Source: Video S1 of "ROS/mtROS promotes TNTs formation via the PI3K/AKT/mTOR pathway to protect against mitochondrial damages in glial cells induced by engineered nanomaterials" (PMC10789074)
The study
The authors expose mouse primary cortical astrocytes and human U251 glioma cells to engineered nanomaterials (cobalt nanoparticles, titanium dioxide nanoparticles or multi-walled carbon nanotubes) and study cell damage and tunneling nanotubes, thin F-actin-rich membrane bridges between cells that do not touch the substrate.

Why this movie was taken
It is the no-nanomaterial control for a set of matching movies of exposed astrocytes. The caption says "physical condition", which probably means physiological, i.e. control; controls in this study received the same volume of water. Cells are primary astrocytes from newborn C57BL/6 mice. The single channel, shown in red, is DiD, a cell membrane dye that the authors use to label nanotubes and vesicles. One panel, high content screening system; the methods give one image every 15 min for 24 h. The printed clock (HH:MM) runs from 00:00 to 24:15; the file has 85 frames, so some time points may be missing. Scale bar 25 µm.

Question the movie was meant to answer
Without nanomaterials, how do the astrocytes and their DiD-labelled membrane structures behave over about a day, including any contacts between cells?

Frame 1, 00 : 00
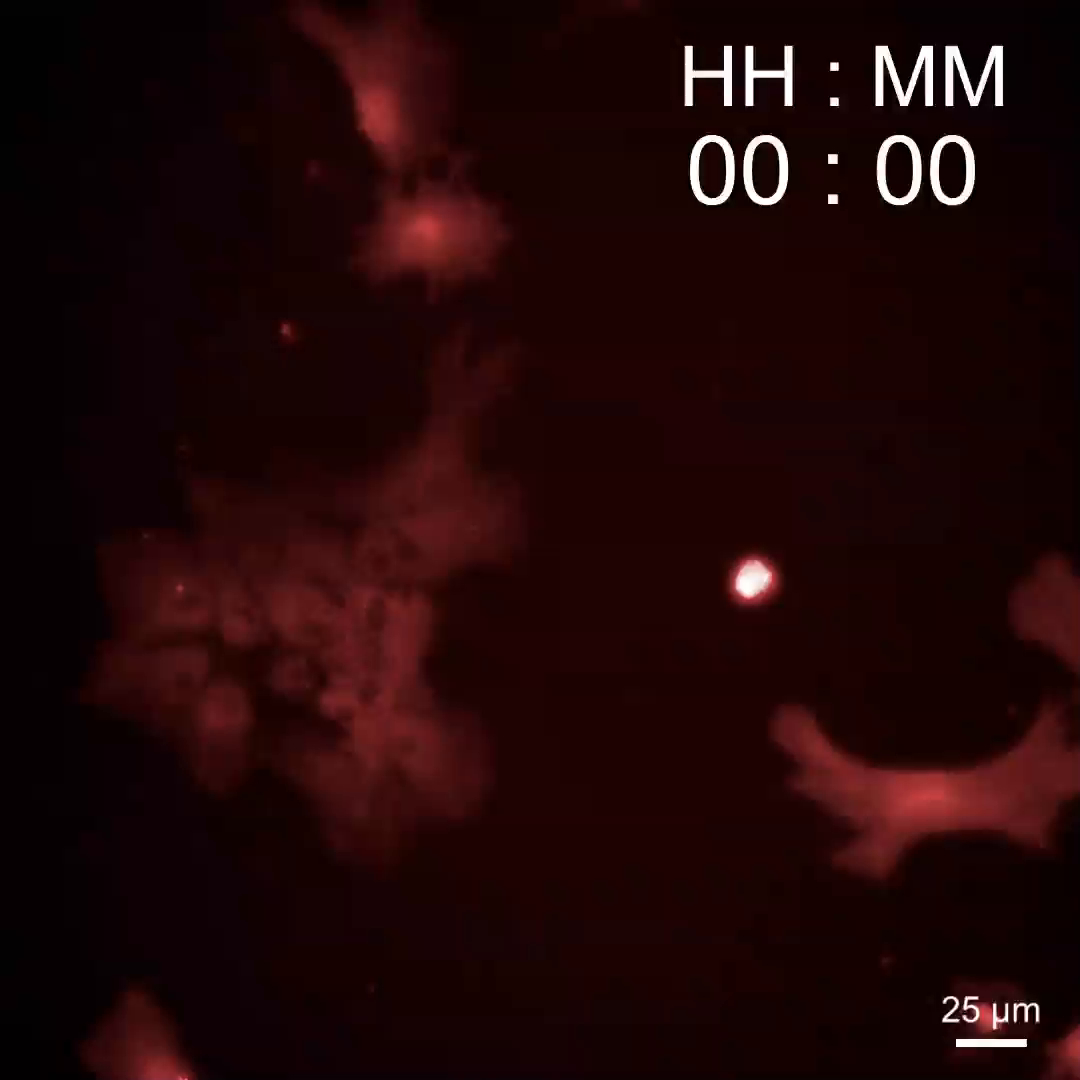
Primary astrocytes in sparse culture spread on the substrate, crawl with actin-driven protrusions, and meet neighbours through broad adhesive contacts or thin processes. DiD inserts into the plasma membrane, diffuses within it, and over hours is usually internalised into endosomes, so it can report cell outline, thin membrane bridges and vesicles. This control probes how much of that remodelling and contact-making happens without nanomaterials, the baseline for judging stress-induced nanotubes.

At the start the astrocytes are attached and mostly well spread. A dozen or more flat cells form a loose island roughly 150 µm across, touching at their margins but leaving gaps; their DiD is dim, probably because the membrane is spread thin. A separate stretched cell, at least 85 µm long and cut by the field edge, has smoothly concave margins that suggest contractile tension between adhesion sites. Above the island, a compact cell already joins its neighbour through several short strands that cross a gap of about 10 µm, probably filopodia or retraction fibres between adherent cells.

The intensely labelled 15 µm sphere is not in the paper's MitoTracker movie of this same field, which marks every spread cell here, so it is probably a dead cell or dye-rich debris. Few discrete puncta are visible, so little DiD appears to be in resolvable vesicles yet. No long bridge is definite, and this widefield-like view cannot show whether one is lifted off the substrate.

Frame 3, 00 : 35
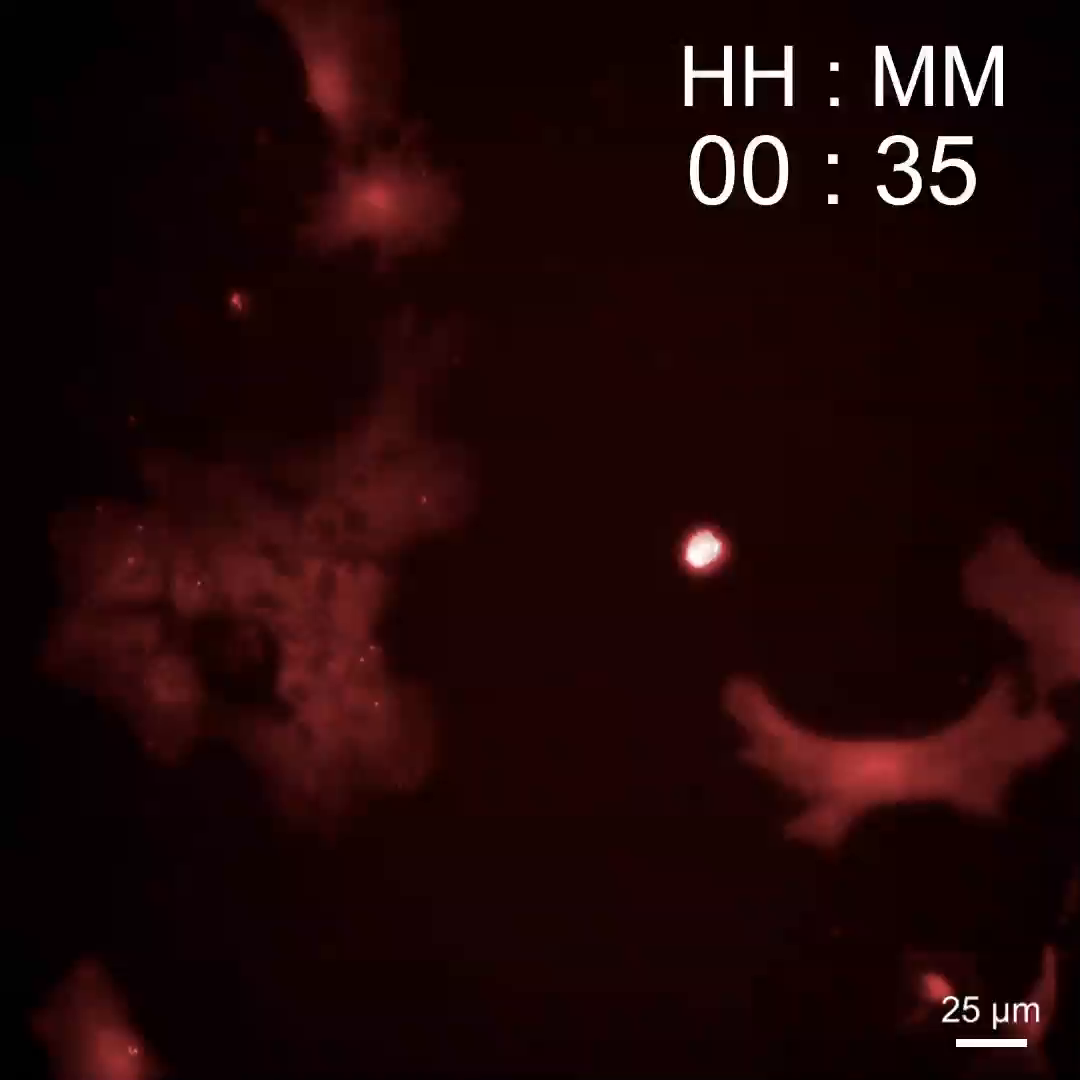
One cell inside the astrocyte island shrinks while its neighbours hold their shape and spacing. All of them, the rounded one included, move about 20 µm together, so this is field drift, not migration. The central gap opens mainly after 00:17, as the dim cell it held draws in and separates from the cells around it. The paper's MitoTracker movie of the same field shows that cell still there, small and ragged-edged, so it probably contracted; a focus change or complete detachment fits less well.

Fine DiD puncta are still rare over the flat cells, about two at the start and seven by 00:35. This could be the beginning of endocytosis of labelled membrane, although sharper focus or settled dye aggregates could look similar.

The rounded cell neither spreads nor divides. The stretched cell keeps its concave edges, suggesting stable adhesions under tension, and the drift now reveals its far arms meeting a neighbour. Short strands appear to span the narrow gap between them and are clearer in the MitoTracker movie. They look like an ordinary adherent contact, and no long thin bridge is resolved.

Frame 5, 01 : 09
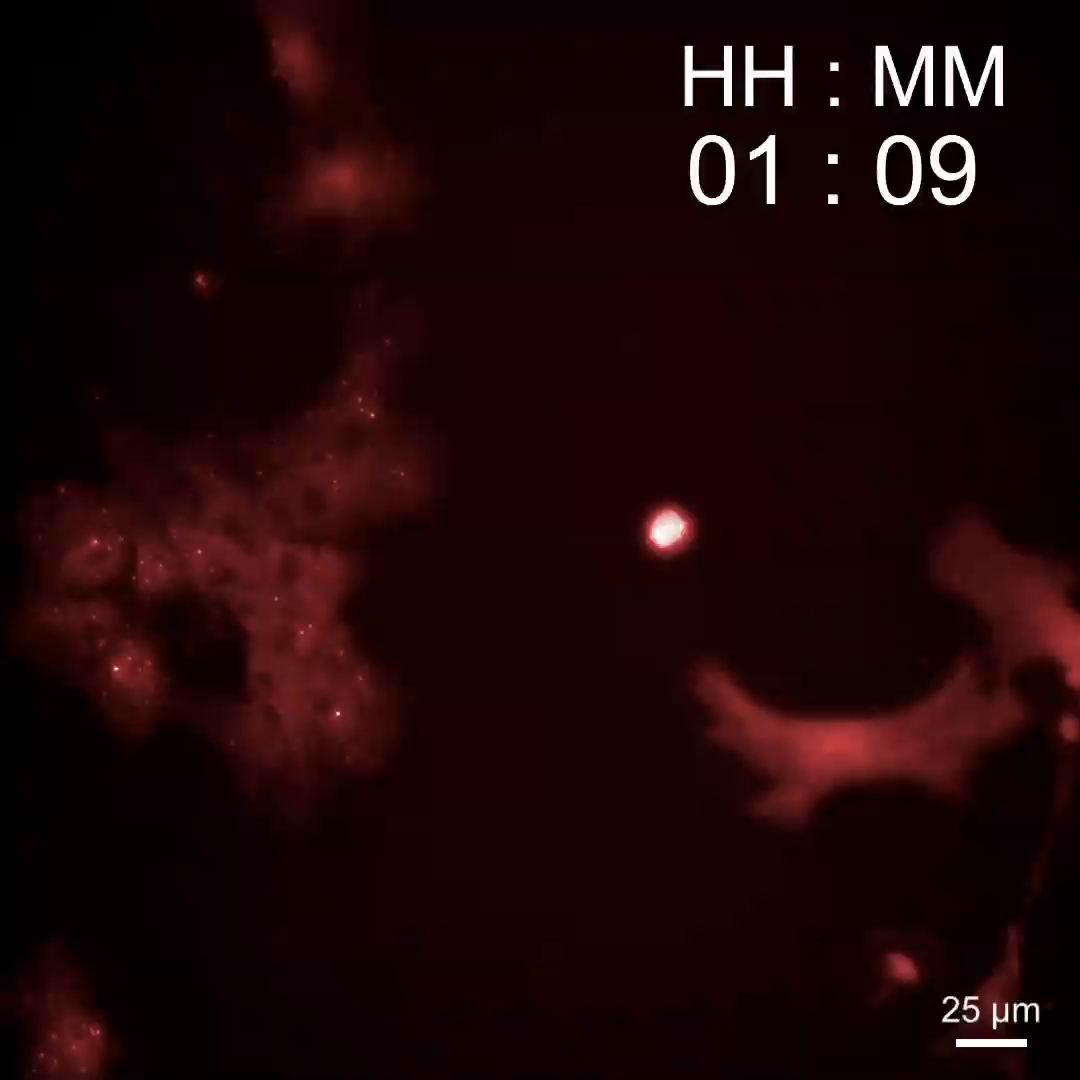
The flat astrocytes appear to be concentrating DiD into more vesicle-like structures: fine puncta are modestly more numerous by 00:52 and clearly more so by 01:09, both across the island and in the separate cell below it. Their clustering within individual cells favours endosomes over randomly settled dye. However, the upper pair and the stretched cell blur as island detail sharpens, so a focus shift probably exaggerates the increase.

At the far side, a tapered cell is joined by a thin, slightly beaded process, at least 60 µm long, toward a compact labelled body beneath the stretched cell's neighbour. Continued shared drift of about 14 µm brings it into view, so its formation was not captured. It could be a nanotube, an adherent astrocyte process or a retraction fibre; membrane label alone cannot separate these, and its far end is not resolved.

The island's gap stays open, and the rounded cell neither spreads nor divides.

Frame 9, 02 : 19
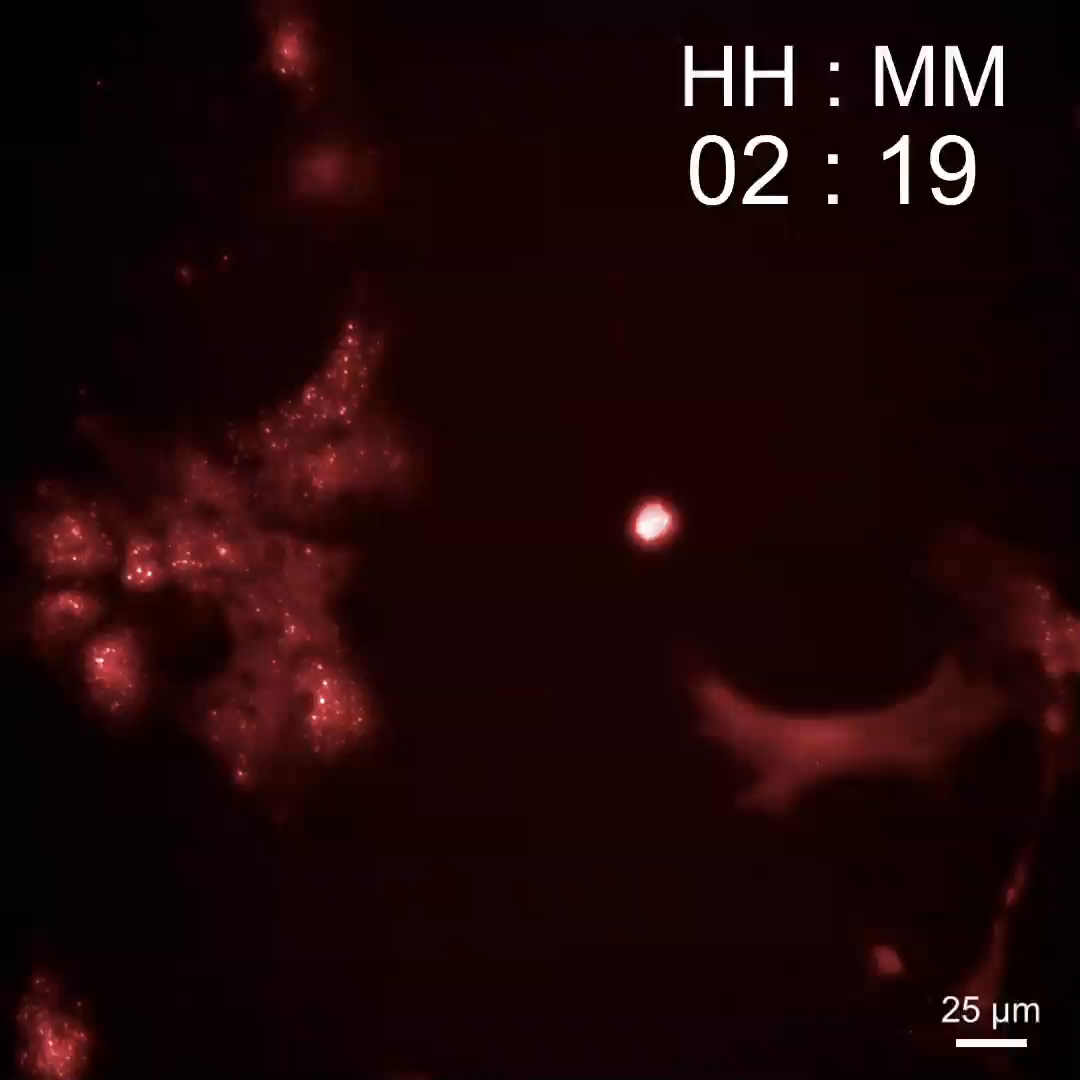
The island's astrocytes are moving more DiD from their surfaces into vesicles, probably by continuing endocytosis. Resolvable puncta multiply from about 30 at 01:09 to nearly 120 by 02:19, lining the island's tapered upper arm and clustering in individual cell bodies. The upper cell and the stretched cell's neighbour also show puncta by 02:19, so the change is not confined to the island; this makes focus alone a weaker explanation.

Along the island's outer side, cell bodies about 20 µm wide stand out as the label between them fades, most clearly after 01:44. This could look like thin margins withdrawing under actomyosin contraction. However, the paper's MitoTracker movie of the same field still shows a largely continuous sheet at 02:19, so loss of DiD from thin margins explains most of it and the contacts probably hold.

The stretched cell remains mostly diffuse with almost no puncta, yet its label dims by about a third and its far arm fades while the cell stays spread in the MitoTracker movie. Surface dye is therefore fading there before vesicles fill, or the cell lies at a different focal height. The thin process persists and looks more beaded; no vesicle transfer is evident. The rounded cell is unchanged.

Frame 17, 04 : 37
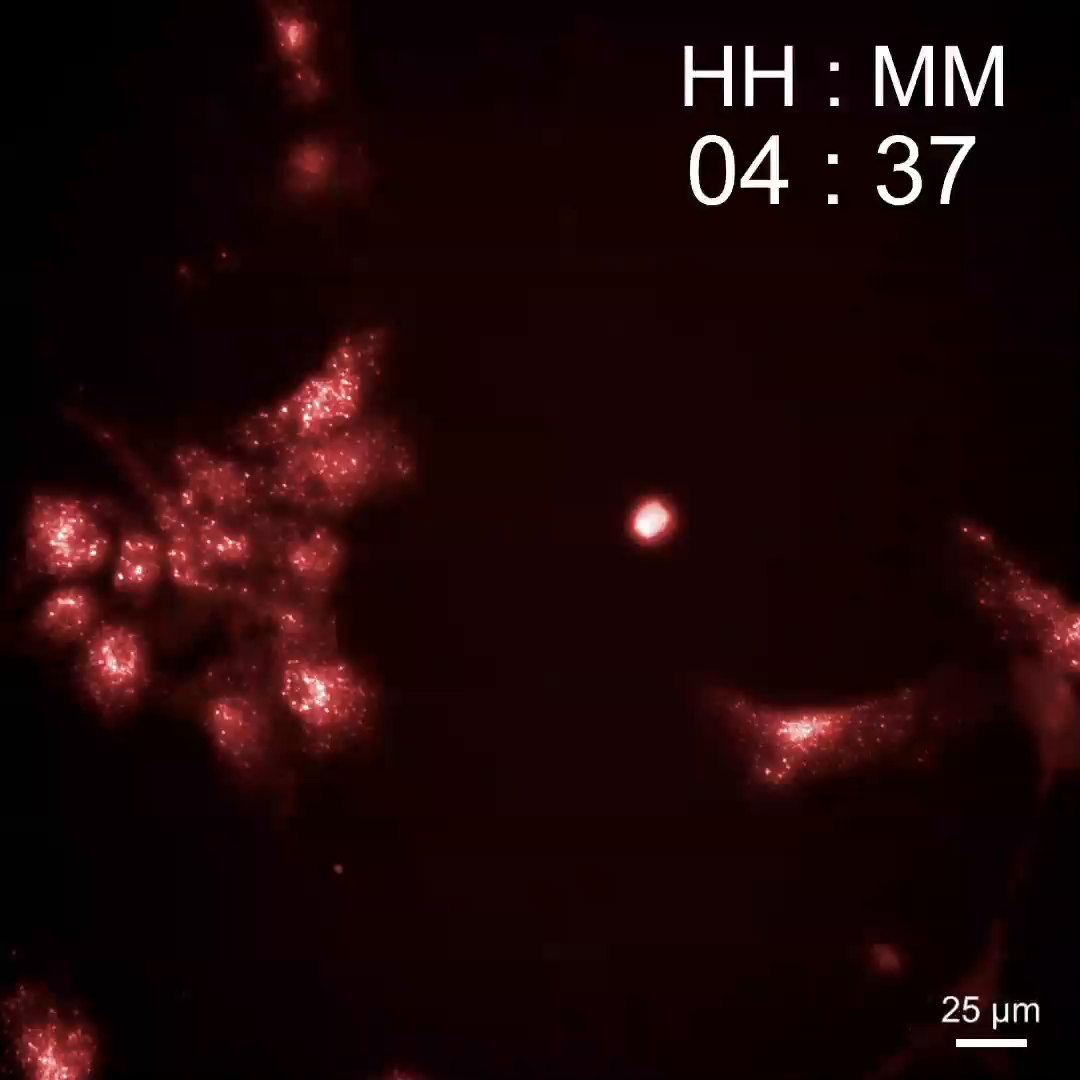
The stretched astrocyte now joins the others in gathering DiD into vesicles. Still diffuse at 02:36, it shows scattered puncta by 02:53 and a bright central cluster by 04:20. Its label keeps dropping until about 03:28, to roughly half its 01:09 level, and then rises as the cluster builds. The earlier lack of puncta therefore looks like delayed uptake or trafficking rather than a lasting difference, although focus may contribute.

In the island, puncta also gather centrally in many cells. In other cells, dynein carries endosomes along microtubules toward recycling and late compartments near the nucleus; that is probably happening here. Diffuse label fades between the bodies, but the paper's MitoTracker movie of the same field shows the sheet still joined and the stretched cell still reaching its full length, about 110 µm. The dimming arms have lost dye, not pulled back.

A faint extension from the island sharpens into a straight process roughly 45 µm long. It points into cell-free space, favouring an adherent process or retraction fibre over a nanotube. The long beaded process fades in DiD but persists in the MitoTracker movie, so it has probably not retracted. A diffuse, puncta-free cell emerges beside the stretched cell's neighbour. The rounded cell is unchanged.

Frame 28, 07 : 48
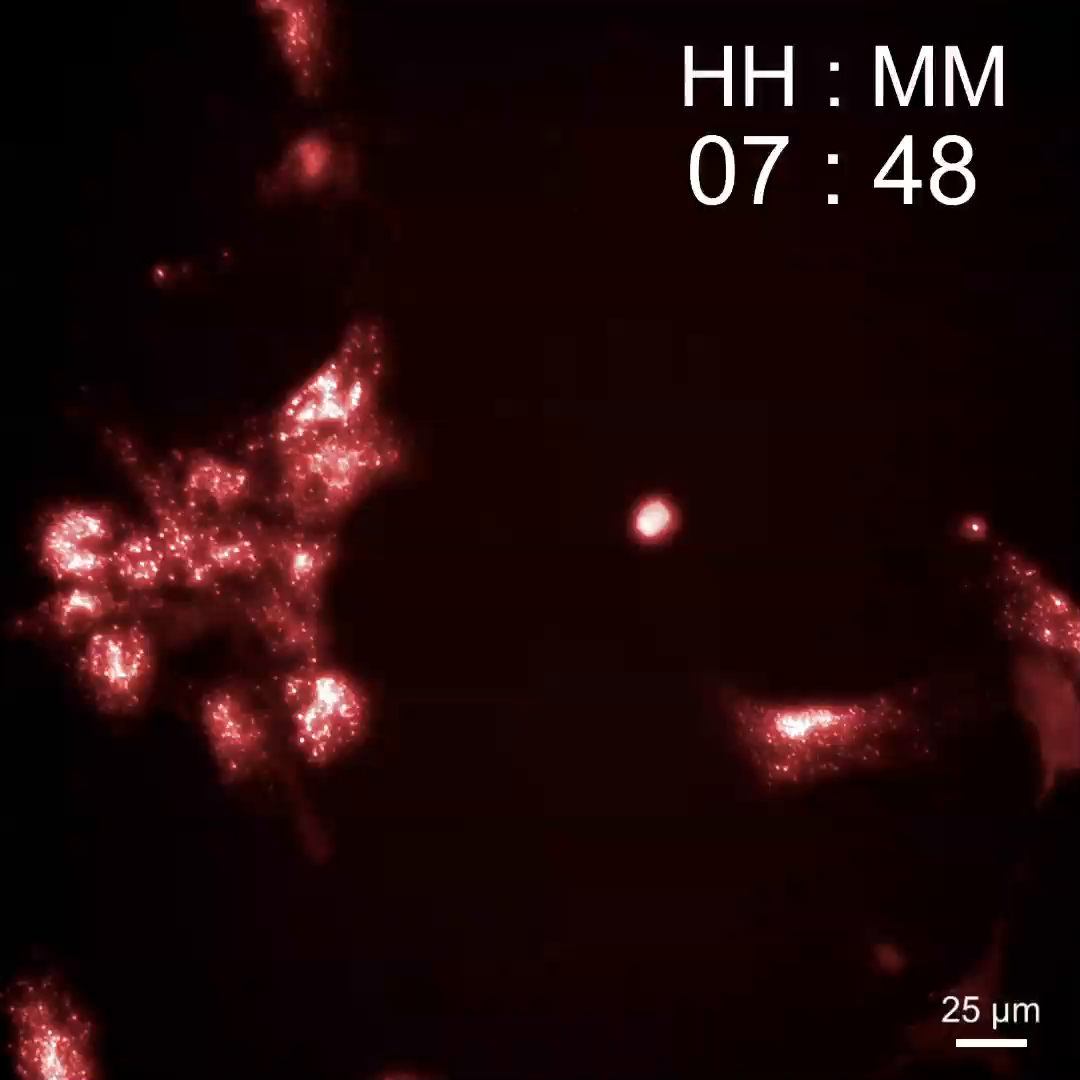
The island's astrocytes are consolidating internalised DiD into larger compartments around their nuclei. Between 04:37 and 07:48, scattered puncta gradually become dense patches, and several cells show crescents or rings around a dim centre that is probably the nucleus. In other cells, endosomes gather there, fuse and mature into late endosomes and lysosomes; that probably explains the pattern, though this view cannot resolve fusion. The island's displayed DiD signal has also roughly doubled since the start, so inward movement of surface dye is not the whole story; residual dye taken up from the medium, or a focus change, could add to it.

The lower margin starts to protrude. A dim, blunt process stands out from the lamella by about 06:38, and its tip advances about 13 µm to 07:48, when it is roughly 35 µm long and points into open space. Actin-driven outgrowth is likely. The earlier straight process fades to a row of puncta. Neither ends on a neighbour, so neither is a demonstrated nanotube.

The stretched cell's arms look shorter as its central cluster intensifies, but the paper's MitoTracker movie of the same field shows them still extended, so lost surface dye mimics retraction. The diffuse cell beside its neighbour brightens without puncta. It has no MitoTracker signal, so it may be dead or depolarised. The rounded cell remains unchanged.

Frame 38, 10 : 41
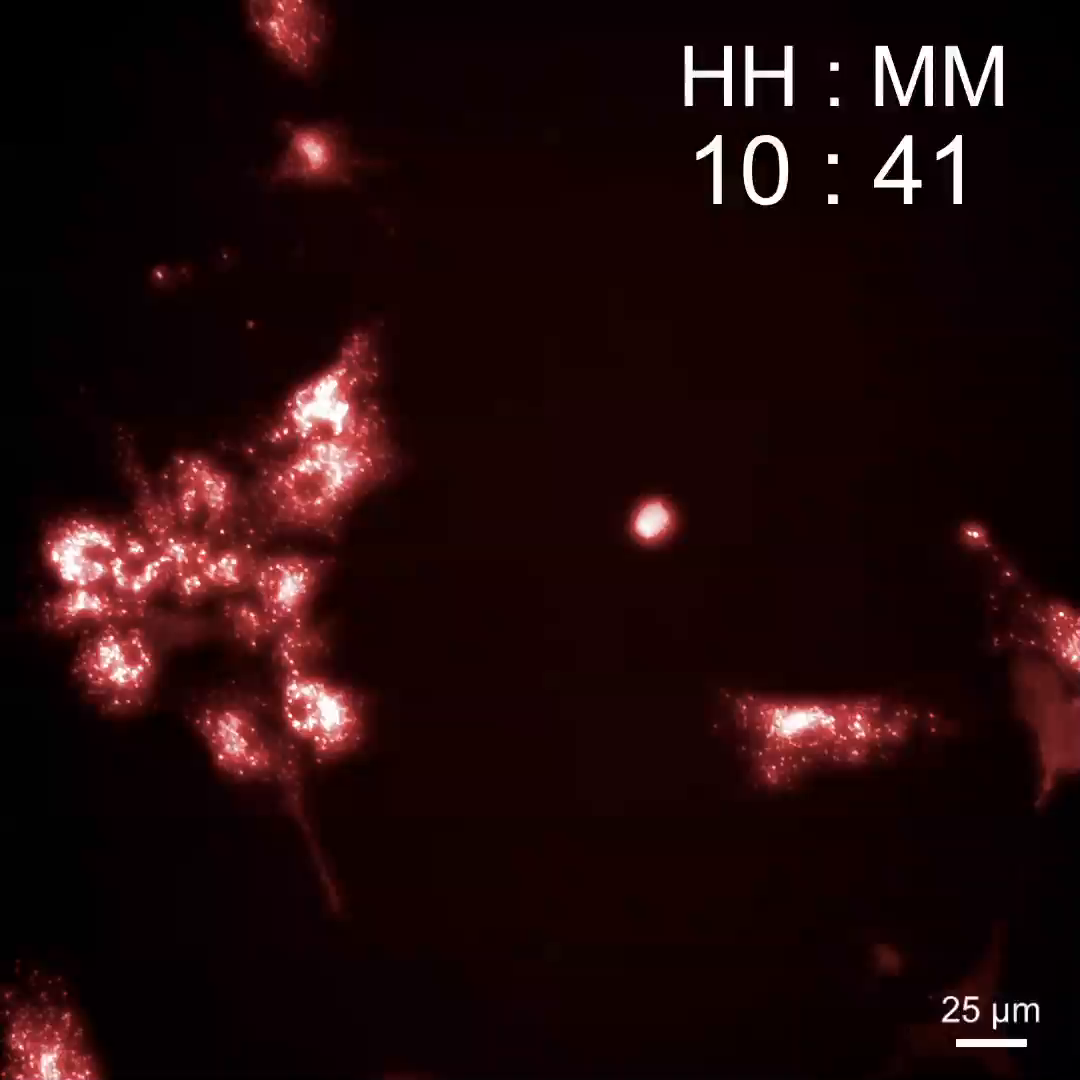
One astrocyte at the island's lower margin is extending a process while DiD keeps draining from its neighbours' thin margins. The process tip advances about 24 µm into open space, mostly by 09:49, then stalls as the shaft narrows. The rounded cell stays in place, so this is not field drift. Actin probably pushes the tip, with microtubules supporting the shaft. No partner is reached, so it is not a nanotube bridge.

The island's upper pair seems to separate from the cells below, where a narrow punctate strand links two bodies, and the stretched cell's neighbour seems to shrink to a beaded strand. In the paper's MitoTracker movie of the same field, however, dim sheets still fill the first space and a broad lobe still surrounds the second. The cells keep most of their spread area, and DiD no longer marks the thin parts well.

The compact cell above the island becomes spiky, with short thin processes radiating from a brighter body. In the MitoTracker movie one of them reaches toward the island's tapered upper cell without a clear contact.

Perinuclear DiD patches become denser, consistent with continued endosome accumulation, and puncta still mark the stretched cell's outer arm. The diffuse cell remains without puncta, and the rounded cell is unchanged.

